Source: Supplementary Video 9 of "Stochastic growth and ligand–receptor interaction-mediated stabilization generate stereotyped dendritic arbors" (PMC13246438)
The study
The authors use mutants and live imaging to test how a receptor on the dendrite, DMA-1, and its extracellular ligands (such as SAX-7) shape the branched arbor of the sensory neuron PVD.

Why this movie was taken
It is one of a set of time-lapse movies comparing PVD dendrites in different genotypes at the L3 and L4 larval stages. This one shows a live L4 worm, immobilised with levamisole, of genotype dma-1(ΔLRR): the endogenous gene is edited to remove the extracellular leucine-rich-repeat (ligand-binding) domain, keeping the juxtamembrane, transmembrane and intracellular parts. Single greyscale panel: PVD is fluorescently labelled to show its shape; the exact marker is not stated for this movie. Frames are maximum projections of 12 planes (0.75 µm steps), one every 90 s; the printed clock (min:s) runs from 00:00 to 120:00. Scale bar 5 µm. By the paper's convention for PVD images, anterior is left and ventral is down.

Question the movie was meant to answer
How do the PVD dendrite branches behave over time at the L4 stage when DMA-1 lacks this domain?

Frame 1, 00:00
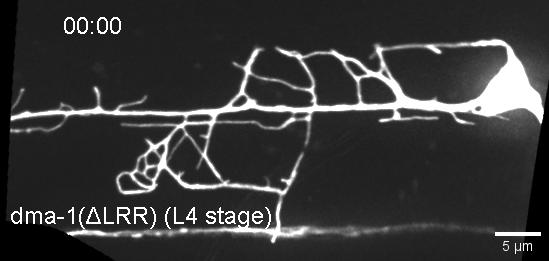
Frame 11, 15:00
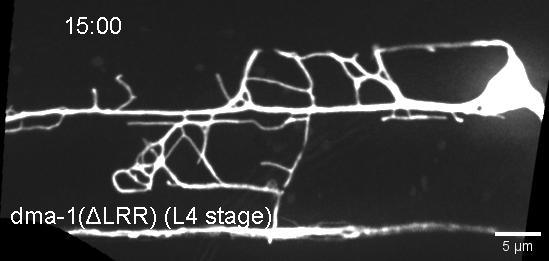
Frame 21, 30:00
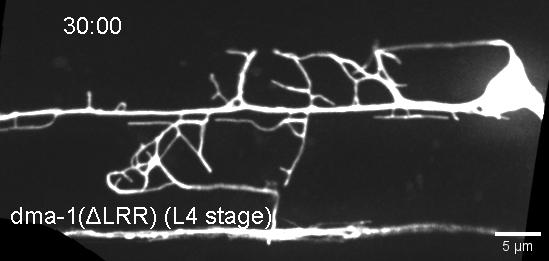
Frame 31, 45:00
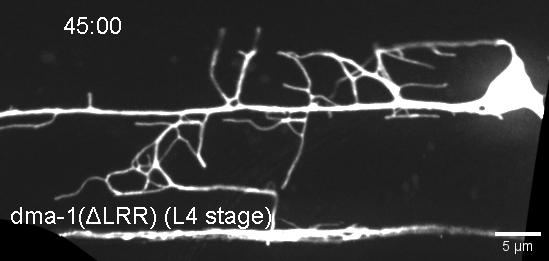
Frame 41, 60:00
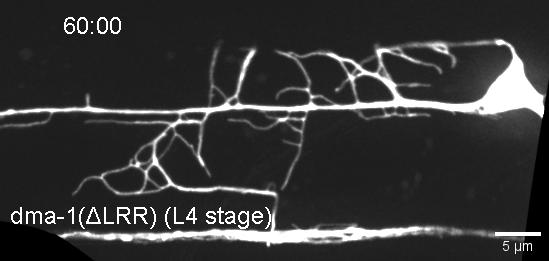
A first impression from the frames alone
Long-lived branches run parallel to the primary dendrite at similar distances on both sides: a possible remnant of the tertiary line. Seen: the dorsal process runs anteriorly about 7 µm from the primary dendrite, and several dorsal branches end or turn near that level. The horizontal ventral branch runs about 8 µm away on the other side and turns sharply at its posterior corner. Both runs last two hours while fine twigs turn over. Known: wild-type tertiary branches run along the muscle border and need LRR ligand binding. Inference: some positional information may survive without the LRR domain, such as a mechanical muscle/epidermis border or another receptor, so the arbor may be less random than the notes say. A single animal could show this by chance, and the limited depth may cut off some dorsal tips.

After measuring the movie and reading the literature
A few mutant dendrite branches run lengthwise
In one worm whose dendrite receptor cannot bind its ligand, two lasting branches run lengthwise at roughly the distance of the normal tertiary branches, and one worm with no receptor shows three such branches on one side, but whether any cue places them was not tested.

No test here links these branches to a landmark: nothing but PVD is labelled, there is one movie per genotype and stage, and I ran no comparison with randomised branches. What follows is description plus a guarded inference.

PVD normally sends secondary branches up and down the body wall; at the outer muscle border they turn lengthwise as tertiary branches, where SAX-7 is concentrated. The first reader saw two long-lived lengthwise branches in a worm whose DMA-1 lacks its ligand-binding domain, and wondered whether a trace of the tertiary line survives.

The two branches are real, each present in 20 of 20 sampled frames. The dorsal one stays 6.2-6.6 µm from the primary; the ventral one drifts from 8.5 to 10.0 µm, so the sides are only roughly matched. Near-parallel neurite makes up 64% of ventral skeleton at 8-9 µm against 9% at 2-8 µm, and 46% against 18% dorsally, but it is equally common (65%) at 1-2 µm ventral to the primary. In wild type the same measure picks out the known lines at 6-10 µm. The row of dorsal tips is weak evidence: tips cross the level into defocused extensions, and focus or tilt jumps between frames 47 and 48.

Among four other mutant movies the pattern is clear in one, dma-1(null) at L4: one long dorsal run and two other branches turning lengthwise, still there at two hours. That animal has no DMA-1, so if a cue is at work it probably does not need DMA-1. But its runs lie at two levels, about 6.5 and 9.2 µm, with a dip between (19% at 8-9 µm), and none is ventral. lect-2 is weak (20% at 6-7 µm), sax-7 has too few long branches, and ΔLRR at L3, the same genotype, shows none. Published adult panels of dma-1(null) and ΔLRR contain similar runs, one panel each.

Muscle edge or lateral axons are candidate landmarks by inference only; chance remains a serious rival. In the parts I read, the paper calls these arbors disorganized and plots length and turnover, not position. The nearest opened paper, PMC12680191, measured poor coverage of SAX-7 tracts in a non-binding mutant: tertiary alignment is largely lost. What is left is whether the surviving long branches prefer that level. Labelling muscle edges and lateral axons in many dma-1(null) and ΔLRR L4 animals, against randomised branches, would decide.

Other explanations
(1) Chance in a disordered arbor, the eye drawn to straight runs: about 0.3. For: one animal per genotype, 1 of 4 other mutant movies, absent in ΔLRR L3, differing levels in the null, and poor coverage of SAX-7 tracts in a published non-binding mutant. Against: recurrence in dma-1(null) L4 and in two Fig. 1b panels, though those panels were picked by the authors as representative for other purposes. Not excluded. (2) Growth biased along the body axis without a specific line: about 0.15. For: many lengthwise twigs at 1-2 µm ventral in the mutants (main 582/896, lect-2 419/819, sax-7 278/457). Against: low share at intermediate distances. (3) Focus or projection artefact for the whole pattern: about 0.1; probable for part of the dorsal tip line. For: blurred extensions and higher tips after frame 48. Against: both runs persist across the focus change. (4) Fasciculation with unlabelled lateral axons such as PLM is one form of the landmark idea, within the 0.4. For: dendrites follow PLM carrying SAX-7/MNR-1 and LECT-2 marks the sublateral cord and commissures. Against: PLM guidance there needed added ligand; no axon is labelled here. Remainder: a residual effect of the retained DMA-1 part, about 0.05.

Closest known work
Nearest: PMC12680191 (opened). It imaged endogenous SAX-7 and PVD in dma-1(non-binding): length of sublateral SAX-7 tract without dendrite was far greater than wild type (n = 20 each). Same: ligand-free receptor, position relative to the tertiary line. Differs: adult point mutant, coverage score, no null in that measure. Left as new: only the question whether the few surviving long branches prefer that level, and the hint from one dma-1(null) movie that this would not need DMA-1. PMC5079751 (opened): wild-type tertiaries follow the outer muscle border; SAX-7 is enriched there; LECT-2 marks sublateral cord, muscle borders and commissures; lect-2 alleles failed completely to form T-shaped tertiaries, which speaks against retained patterning in that genotype. PMC8279360 (opened): several patterning pathways; no matching result in passages found. PMC3927720 (tried, a check, not available). PMC4811766 (not opened; abstract): excess DMA-1 traps dendrites where SAX-7 is high. Eight searches found no report of DMA-1-independent tertiary-level runs; some key older papers could not be read.

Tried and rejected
Equal spacing on both sides: rejected (6.2-6.6 against 8.4-10.0 µm). Tip line as a hard boundary: rejected; tips cross it and focus matters. Pure focus artefact for the long runs: rejected; they persist across frames 47/48. Dependence on the retained part of DMA-1: not favoured, as one dma-1(null) animal shows similar runs, but n = 1. General feature of ligand-pathway mutants: not supported (1 of 4 clear). Not done: randomisation test, twig counts, sax-7 at the outer level (5/35 at 7-8 and 9/23 at 8-9 µm dorsal, mostly the stub by the soma, too few to use). Absolute distances were not compared between adult figures and larval movies, because stages differ and scale bars look hard to reconcile. The cord intensity after frame 48 in a check is not meaningful, the cord being out of view.

